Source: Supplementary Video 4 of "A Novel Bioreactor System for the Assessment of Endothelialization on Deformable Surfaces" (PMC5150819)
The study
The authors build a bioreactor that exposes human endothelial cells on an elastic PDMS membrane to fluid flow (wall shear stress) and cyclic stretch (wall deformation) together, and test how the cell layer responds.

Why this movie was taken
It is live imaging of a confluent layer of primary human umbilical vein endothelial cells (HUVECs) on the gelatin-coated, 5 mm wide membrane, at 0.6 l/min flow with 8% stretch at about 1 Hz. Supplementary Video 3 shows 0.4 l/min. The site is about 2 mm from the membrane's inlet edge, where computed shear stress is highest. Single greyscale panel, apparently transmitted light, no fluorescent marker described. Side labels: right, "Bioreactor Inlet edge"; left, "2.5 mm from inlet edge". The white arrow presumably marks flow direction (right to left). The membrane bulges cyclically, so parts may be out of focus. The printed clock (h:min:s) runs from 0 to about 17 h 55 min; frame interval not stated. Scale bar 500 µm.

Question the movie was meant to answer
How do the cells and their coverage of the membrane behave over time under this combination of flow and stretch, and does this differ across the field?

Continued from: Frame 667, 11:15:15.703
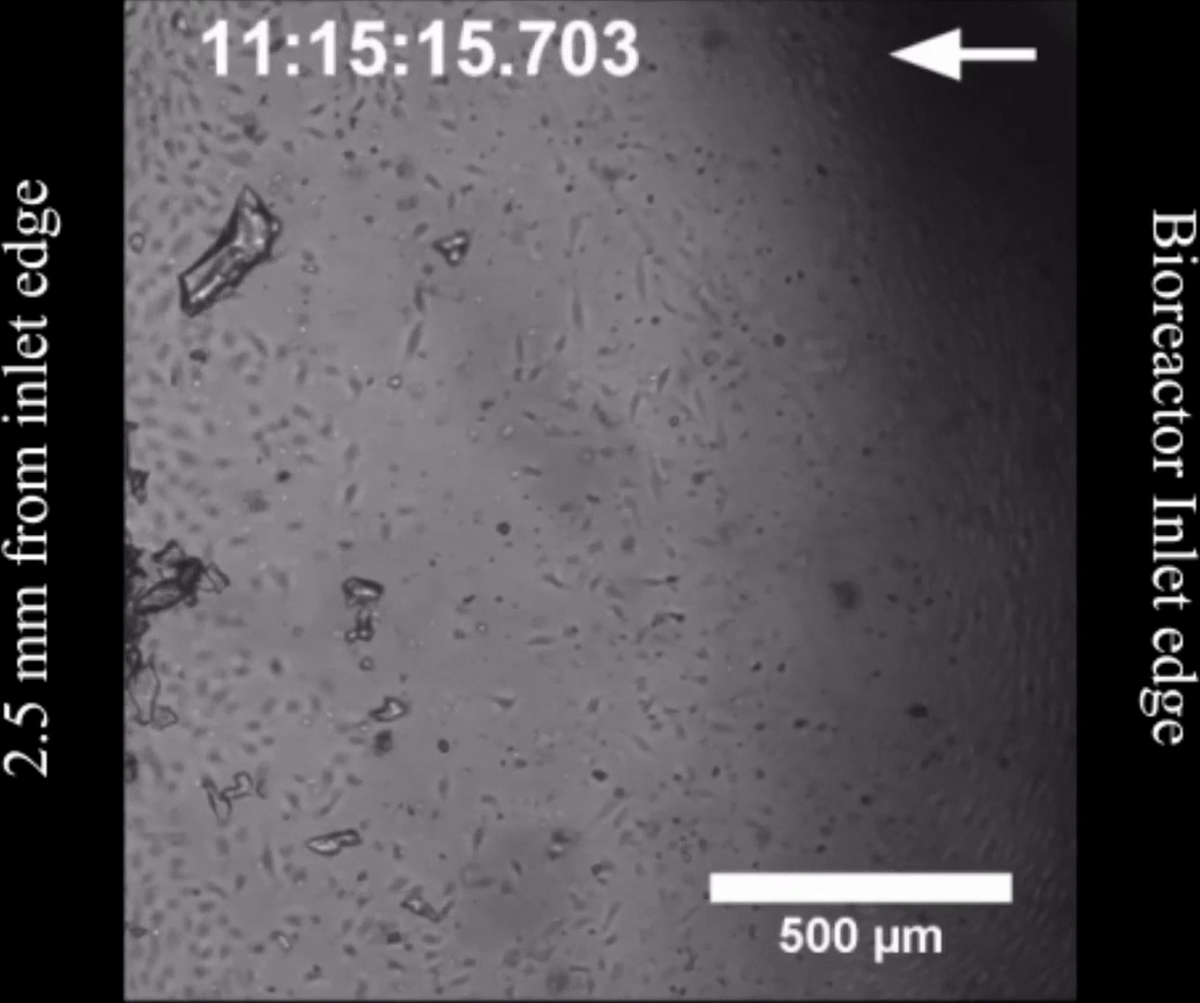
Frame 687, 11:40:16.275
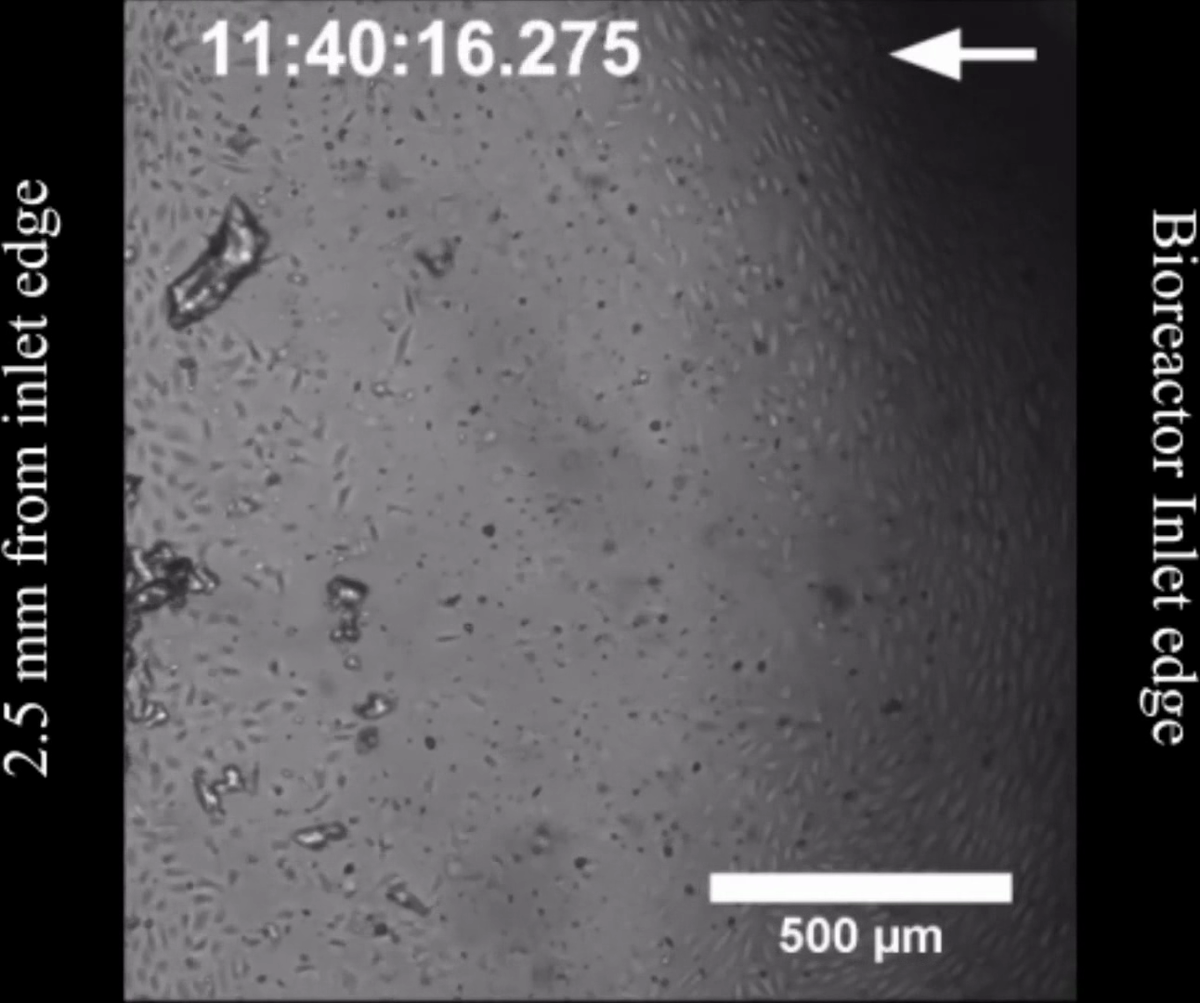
The endothelium stays divided over these 25 minutes: a dense sheet persists nearest the inlet, while separated HUVECs border a clearing that neither reseals nor clearly widens. Cells and debris ride downstream together by about 20 µm, mostly within the first half second, so this is passive membrane motion, not migration.

The same half second makes downstream cells sharp and short, some of them pointed, while many slender cells on the inlet side of the clearing fade. That is too fast for detachment or reshaping, so their disappearance by 11 h 40 min shows no loss, and it confirms that focus governs how many cells can be seen there.

Nearest the inlet, closely spaced HUVECs lie steeply or obliquely across the flow, probably still joined by junctions. The spindle-shaped cell below the triangular body stays attached and steep, creeping downstream by only a few micrometres relative to stuck debris. Surviving cells evidently remain anchored but, too sparse or too loaded, do not rebuild a continuous layer.

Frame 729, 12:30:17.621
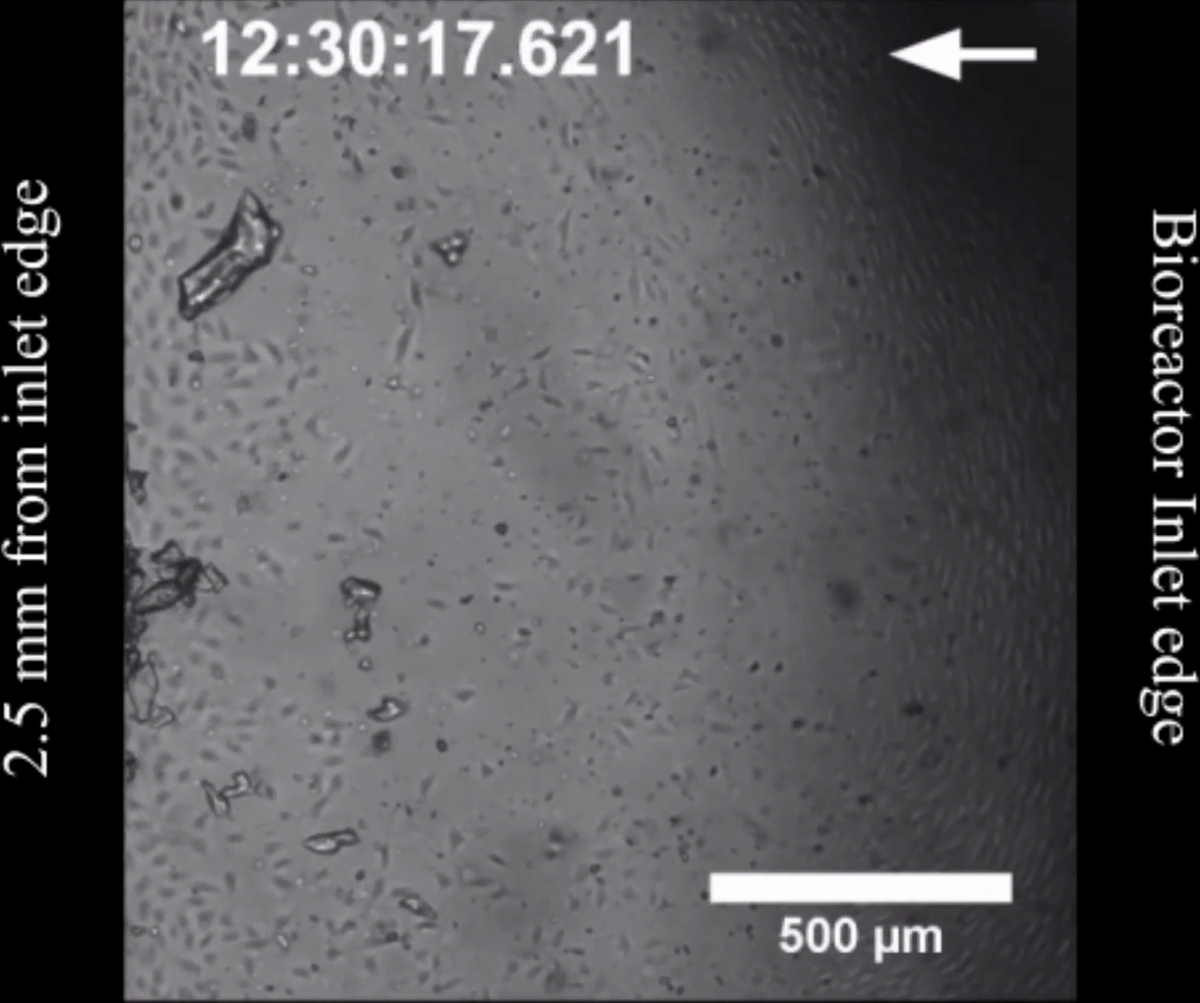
The endothelium is still loosening along the downstream margin of the clearing, one or a few HUVECs at a time. Of two slender neighbours lying steeply across the flow between the spindle-shaped cell and the debris below, only one is clearly visible by 12 h 05 min, and it persists to 12 h 30 min in a similar focus. The other probably crawled away, flattened or detached. Nearby cells remain separated, some lying along the flow, so no shared axis or resealing front has formed.

The spindle-shaped cell keeps its steep orientation while creeping about 10 µm further downstream, with another slender cell nearly end to end with it. Their adhesions evidently tolerate the load, although contact between them cannot be confirmed.

Many slender HUVECs on the inlet side reappear within the final fraction of a second as the membrane moves toward the inlet. Focus has revealed them, so this is neither regrowth nor recruitment. A dense layer remains nearest the inlet, though blur hides its junctions.

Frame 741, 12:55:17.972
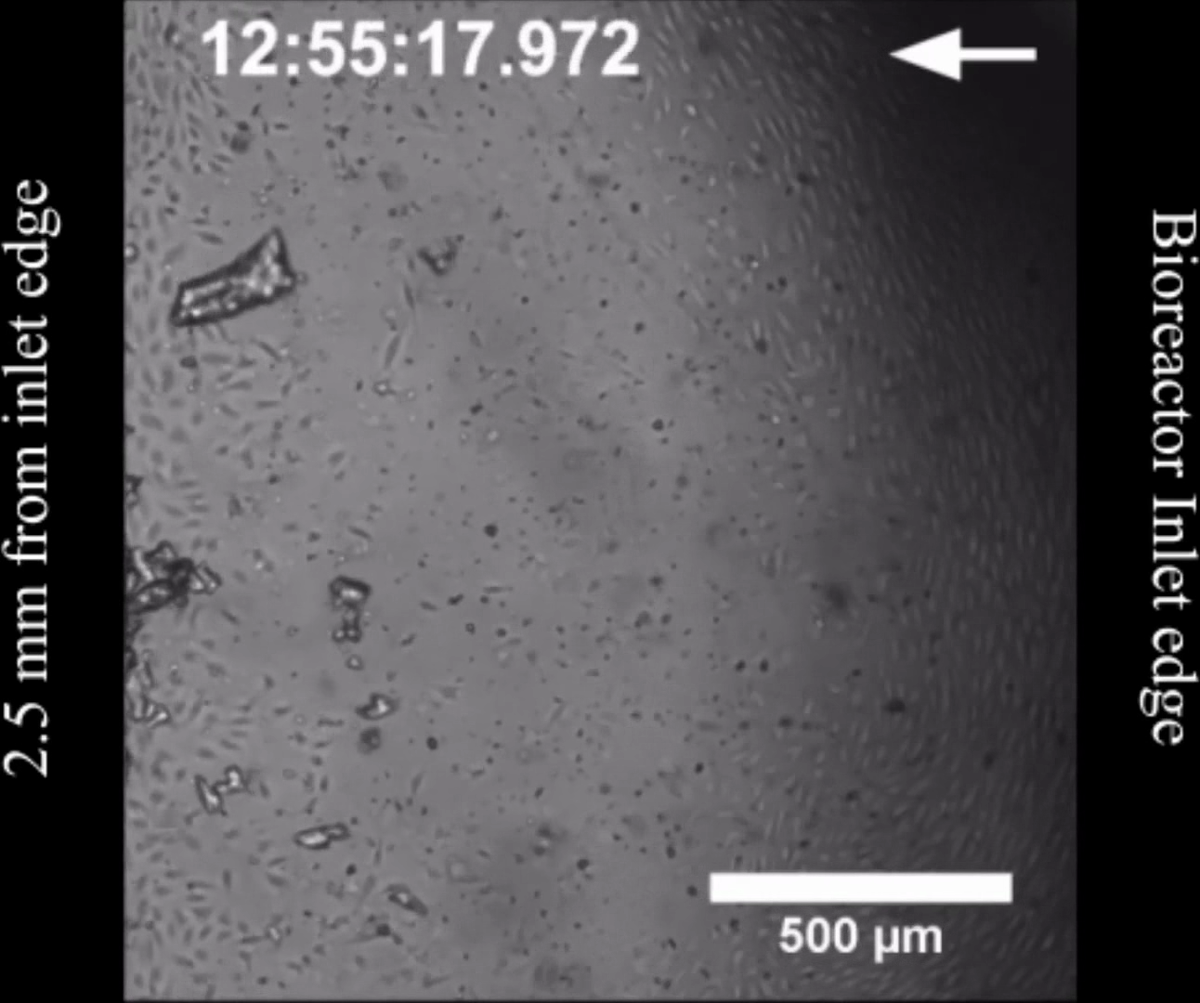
The HUVECs hold the same divided arrangement over these 25 minutes: a dense population nearest the inlet, separated cells downstream, and a clearing between them that does not reseal. The spindle-shaped cell and the slender cell nearly end to end with it keep their steep orientation. Relative to stuck debris, the spindle has crept about 35 µm downstream since 9 h 35 min, roughly 10 µm per hour, far below usual HUVEC crawling speed. Their adhesions have thus borne the load for over three hours, probably while turning over.

Cells and debris sit about 20 µm further downstream together, again passive membrane motion. The accompanying focus change makes downstream cells crisp and more pointed, reveals close-packed slender cells nearest the inlet, and hides many on the inlet side of the clearing, so none of this shows reshaping, growth or loss.

Downstream, sharp focus shows separated cells of mixed orientation, some along the flow and others oblique. Each probably polarises through its own adhesions and stress fibres, without enough neighbour contact to align collectively. The largest body has turned again with no visible new tear beside it.

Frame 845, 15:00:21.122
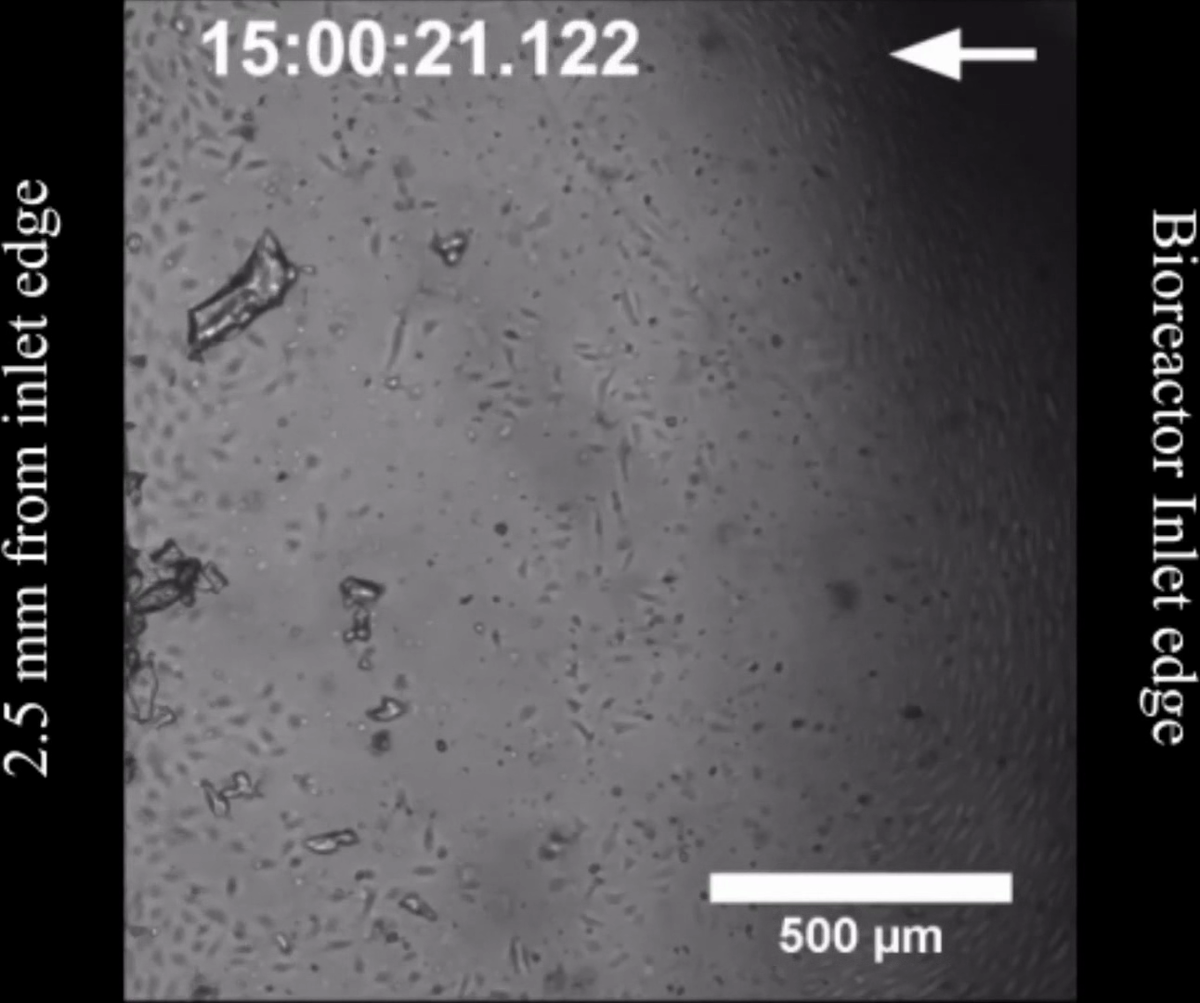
The HUVECs are still being lost from the downstream side of the clearing, so the open ground there grows slowly instead of healing. Below the largest body, the separated cells, several of them lying along the flow, thin out over the two hours. Some loss already shows between similarly focused views at 12 h 55 min and 13 h 45 min; later blur exaggerates the rest. These cells have probably crawled off, flattened or detached, though none is caught leaving. One oblique survivor there turns compact, with a bright halo, from 13 h 20 min, as if partly rounding up, yet stays attached.

Of the two slender cells nearly end to end, the one nearer the triangular body disappears between 13 h 45 min and 14 h 10 min and does not return as the membrane moves, while its partner stays put to 15 h. Long-held adhesion therefore does not guarantee survival in place. A small irregular cell on the partner's inlet side crawls toward it at about 40 µm per hour from 14 h 10 min, so isolated cells can still migrate here.

The slender, steeply oriented HUVECs on the inlet side again look more numerous, but many emerged within the first half second, so focus explains most of this. No resealing front crosses the clearing.

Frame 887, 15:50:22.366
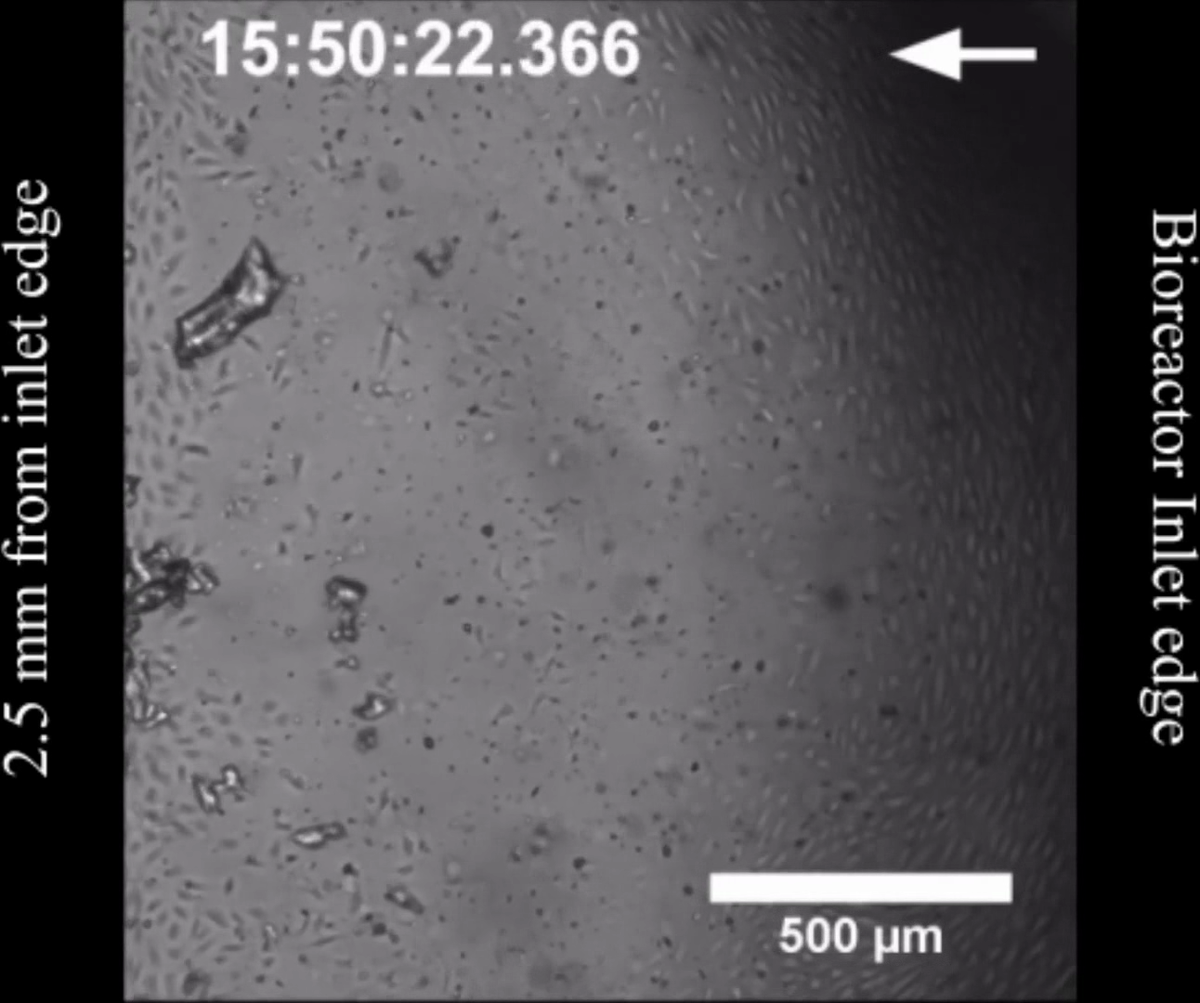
The HUVECs keep the same regional divide over these 50 minutes: a dense population persists nearest the inlet, and the clearing downstream still does not reseal. The membrane ends about 25 µm further downstream, sharpening the closely spaced, slender cells nearest the inlet while many on the clearing's inlet side fade, mostly within the last half second. This is neither growth nor loss. These inlet cells lie steeply to obliquely across the flow, their tilt seeming to vary along the sheet, which could reflect local strain direction, though strain is not measured here.

The small cell that was crawling toward the spindle-shaped cell now reaches it. It narrows to a slender profile by 15 h 25 min and meets the spindle's upper end at an angle by 15 h 50 min. Two isolated cells can thus find each other by migration, although nothing here shows whether a VE-cadherin junction forms. Below the largest body, the survivor that had turned compact lengthens again steeply across the flow, so partial rounding was reversible. Such cells are too scattered to close the clearing, but they suggest the loss noted at 15 h has not simply continued.

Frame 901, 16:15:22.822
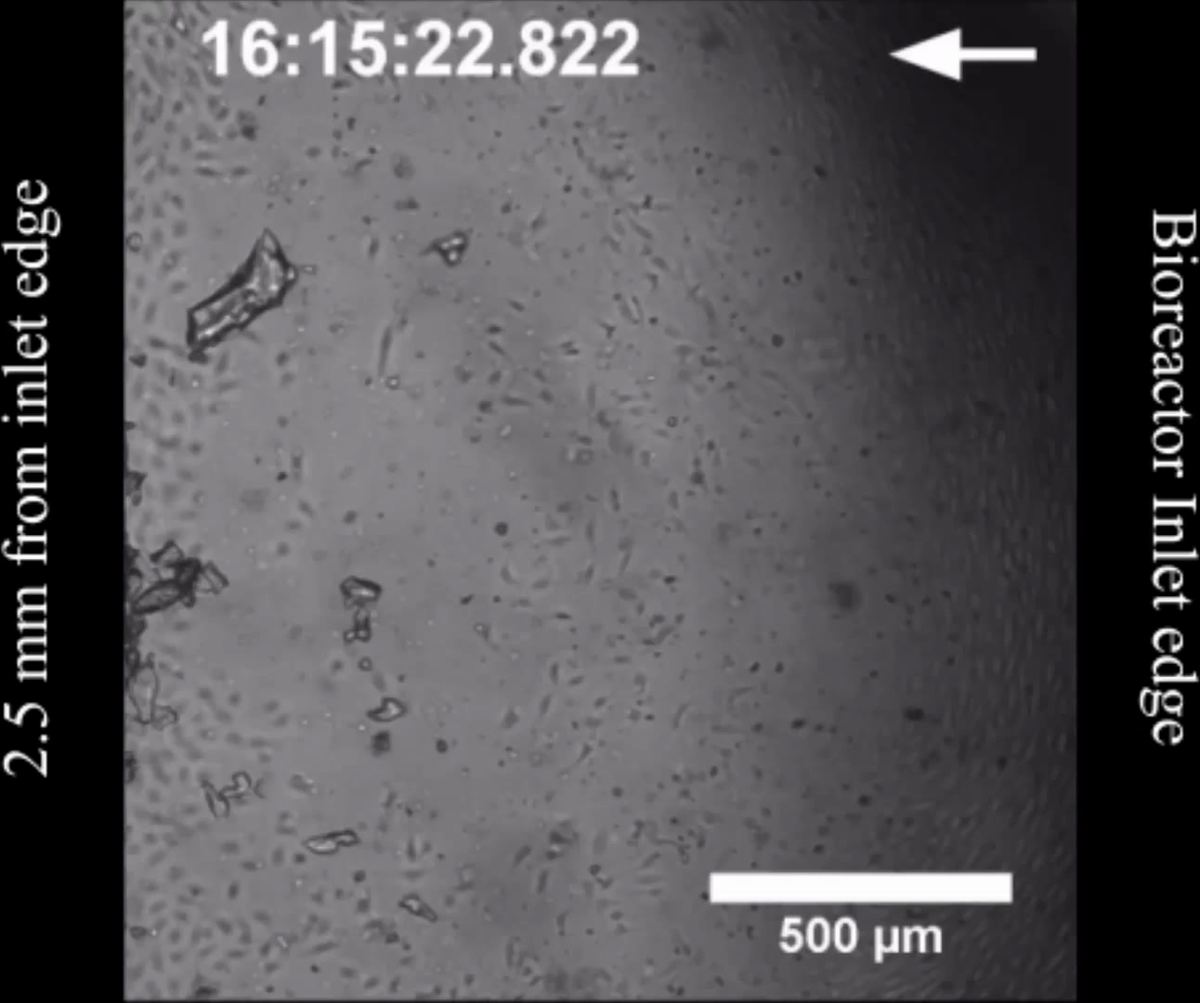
The HUVECs keep their regional divide over these 25 minutes, and the clearing shows no sign of resealing. The main cell-scale change is at the spindle-shaped cell: the neighbour that met its upper end is no longer separate by 16 h 15 min, even before the focus shifts, and a single steep spindle lies about 20 µm further downstream, now clear of the particle at its former tip. The neighbour may have left, or one cell may have displaced or overlapped the other; the frames cannot say which remains. Either way, contact did not yield a lasting pair, and a sudden step after hours of slow creep suggests some adhesions were released.

Below the largest body, the few survivors remain scattered, with no advancing group behind them. The one that had turned compact is now a slender profile steeply across the flow, and another beside it has become oblique, so isolated cells keep reshaping.

The other differences are passive. Within about 0.3 s, the membrane carries cells and debris roughly 20 µm toward the inlet, bringing slender, mostly steep cells on the clearing's inlet side into focus and softening those downstream and nearest the inlet. None of this shows recruitment, rounding or loss.

